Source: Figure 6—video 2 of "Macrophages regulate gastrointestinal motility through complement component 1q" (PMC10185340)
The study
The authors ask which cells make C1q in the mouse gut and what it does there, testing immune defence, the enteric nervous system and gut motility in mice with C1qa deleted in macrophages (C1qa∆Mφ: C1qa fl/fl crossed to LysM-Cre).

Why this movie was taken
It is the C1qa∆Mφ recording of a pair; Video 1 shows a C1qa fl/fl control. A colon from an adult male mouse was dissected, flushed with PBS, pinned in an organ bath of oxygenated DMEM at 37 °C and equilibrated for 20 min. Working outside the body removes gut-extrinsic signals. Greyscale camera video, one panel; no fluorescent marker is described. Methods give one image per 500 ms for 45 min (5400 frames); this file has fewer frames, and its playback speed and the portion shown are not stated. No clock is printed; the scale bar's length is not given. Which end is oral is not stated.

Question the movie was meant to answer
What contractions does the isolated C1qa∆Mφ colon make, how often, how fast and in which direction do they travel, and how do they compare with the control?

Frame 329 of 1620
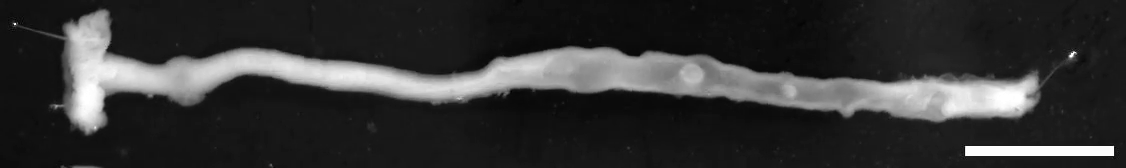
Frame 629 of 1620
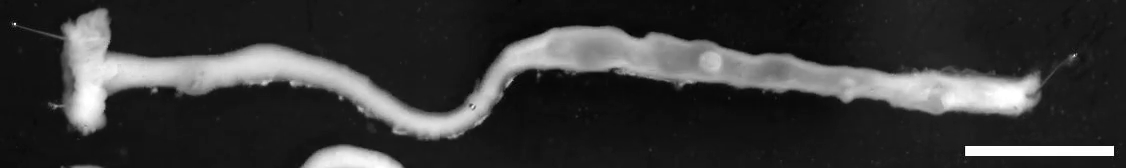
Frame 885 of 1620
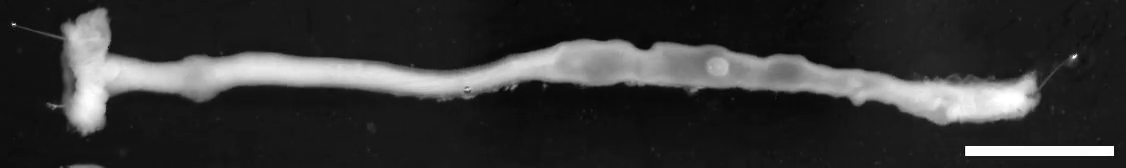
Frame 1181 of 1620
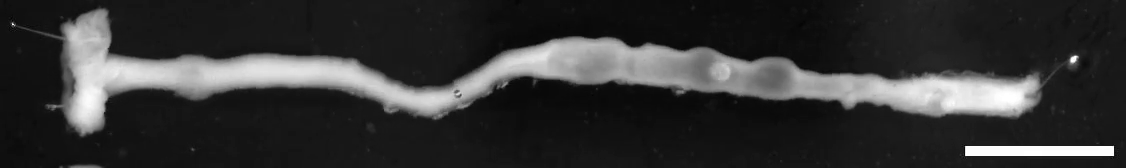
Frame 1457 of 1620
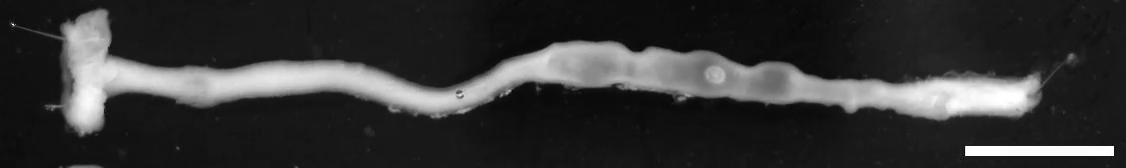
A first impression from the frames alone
Clock-like rhythm that does not slip when a round is weak. The 17 intervals in my notes run from 84 to 108 frames, with a standard deviation of about 6 frames (roughly 7 percent). Rounds at 1258 and 1441 barely brighten the translucent wall, yet the next rounds arrive 96 and 84 frames later. Timing is thus set separately from squeeze strength. This suggests a rhythm generator in or near the opaque half, with variable recruitment of the tube beyond it.

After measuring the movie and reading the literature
Steady gut rhythm despite occasional weak downstream squeezes
In one isolated mouse colon, squeezing waves came about every 90 frames, and the 2 of 17 that barely affected the downstream half were followed by the next wave at the usual time, which fits ordinary mouse colon behaviour and does not prove a clock independent of squeeze strength.

What cannot be settled here comes first. No round failed in the upstream half, and there is no cut, drug or calcium recording, so the movie cannot show that timing is set separately from squeeze strength, nor where the generator is.

The mouse colon makes large travelling contractions, colonic motor complexes, run by nerves in its own wall. The reader noted that in this C1qa-deleted colon they come evenly, and that two rounds which hardly squeezed the translucent half did not disturb the timing.

The observation holds. Seventeen complete rounds average about 90 frames apart, varying by 7 to 9 percent. Two of the 17 stand out: brightening at x600-700 is 5 to 9 units against 16 to 39 in the rest, and the pale constriction seen in a strong round is missing. The next rounds began 93 and 85 frames later, against 89.9 +/- 7.1 otherwise. Downstream strength shows no link to the next interval (r about 0.2), but 17 rounds cannot exclude one up to about 0.6.

The interpretation is only partly supported. The opaque half brightens first and the translucent half 12 to 15 frames after onset, which suits generation in or near the opaque half. But downstream strength is not independent: rounds with weaker upstream narrowing are weaker downstream (r 0.70 to 0.79), and the two weak rounds are the third weakest and weakest upstream. Upstream strength has a borderline link to the next interval (p 0.06 to 0.07). Some width measures do not separate the weak rounds at all. Whether this is a clock or a fresh wait each round is undecided: one onset definition rejects a fixed clock, another does not clearly, and slow drift rescues it. Longer upstream contractions may be followed by longer waits, but onset error could produce that.

The regularity does not repeat in the one other movie: the control's 11 complexes vary by 26 percent, and there upstream strength and duration do predict the next interval, leaning on one long complex. One colon per genotype says nothing about C1q.

The paper plots mean frequency, period and velocity, and shows the bands in Fig. 6G; its two Fig. 6 supplements contain no motility. The nearest known result is PMC8934436: complexes every 183 s proximally but 315 s distally in control colons. Partial proximal complexes are also described in PMC11390470 and shortened ones in PMC4021129.

Verdict: a sound observation of ordinary colon behaviour, with an overstated clock claim.

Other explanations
1. Recovery timed from the end of each upstream contraction. FOR: opaque duration to next interval r about 0.6, following rest r about 0.05, off-on SD 5.5 against on-on 6.9; control r about 0.8. AGAINST: shared onset error gives about 0.73 by itself; durations from two channels agree poorly (r=0.34, p=0.18); the cross-channel test gives forward 0.57, backward -0.60, as onset error would; control backward -0.6, not separable from it. About 35%, not exclusive of the best explanation.
2. Drifting or strict free-running clock. FOR: CV 7-9%; not excluded once drift is allowed. AGAINST: phase residual SD 8.5 and lag-1 +0.27 in one onset set. About 25%.
3. Upstream strength does influence the next interval. FOR: r 0.43-0.47, p 0.06-0.07; control r=0.82. AGAINST: bulge-onset version r=0.32, p=0.21; control leans on one event. About 35%.
4. Brightness is straightening or lifting, not squeezing. FOR: width at x560-640 and x700-760 does not separate the weak rounds. AGAINST: constriction front visibly missing; detrended narrowing at x640-720 tracks brightening (r 0.53-0.62). About 15%.
5. Interstitial-cell slow waves: period far too long for ordinary slow waves (established knowledge), complexes abolished by tetrodotoxin in PMC8934436. About 5%; untestable here.

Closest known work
NEAREST: PMC8934436 (opened by keyword). Control mouse colon CMC intervals 183 s proximal, 189 s mid, 315 s distal (n=7 colons); 100/113 travel oral to aboral; abolished by tetrodotoxin. Same: upstream rhythm continues while many complexes do not register distally (my inference from the intervals). Differs: averages, force transducers, no round-by-round strength-interval test in passages read.
PMC11390470 (opened by keyword): loperamide leaves short partial proximal complexes while mid/distal ones are blocked; differs in being drug-induced, with the proximal rate also slowed.
PMC4021129 (opened by keyword): rhythmic complexes every 1-3 min in isolated colon; in empty colon extent falls to 48%. Differs: preparation effects.
PMC10185340, source: means only.
LEFT AS NEW: only a round-by-round null between downstream strength and next interval, in one colon with 17 rounds.

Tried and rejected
My first reading that the weak rounds contracted almost normally upstream: withdrawn, since opaque narrowing is 3rd weakest and weakest of 17 and tracks downstream brightening. My first reading that a fixed clock is rejected: withdrawn, since it depends on the onset definition and on assuming no drift. Amplitude to previous interval: one weak rank correlation (x700-800, rho -0.51, p=0.05), uncorrected for many tests. Duration to next interval (r up to 0.79): tentative because shared onset error mimics it. Far-distal brightness x900-940: no usable rhythm. Genotype difference in CV (Levene p=0.0002 on intervals): rejected, one colon each.

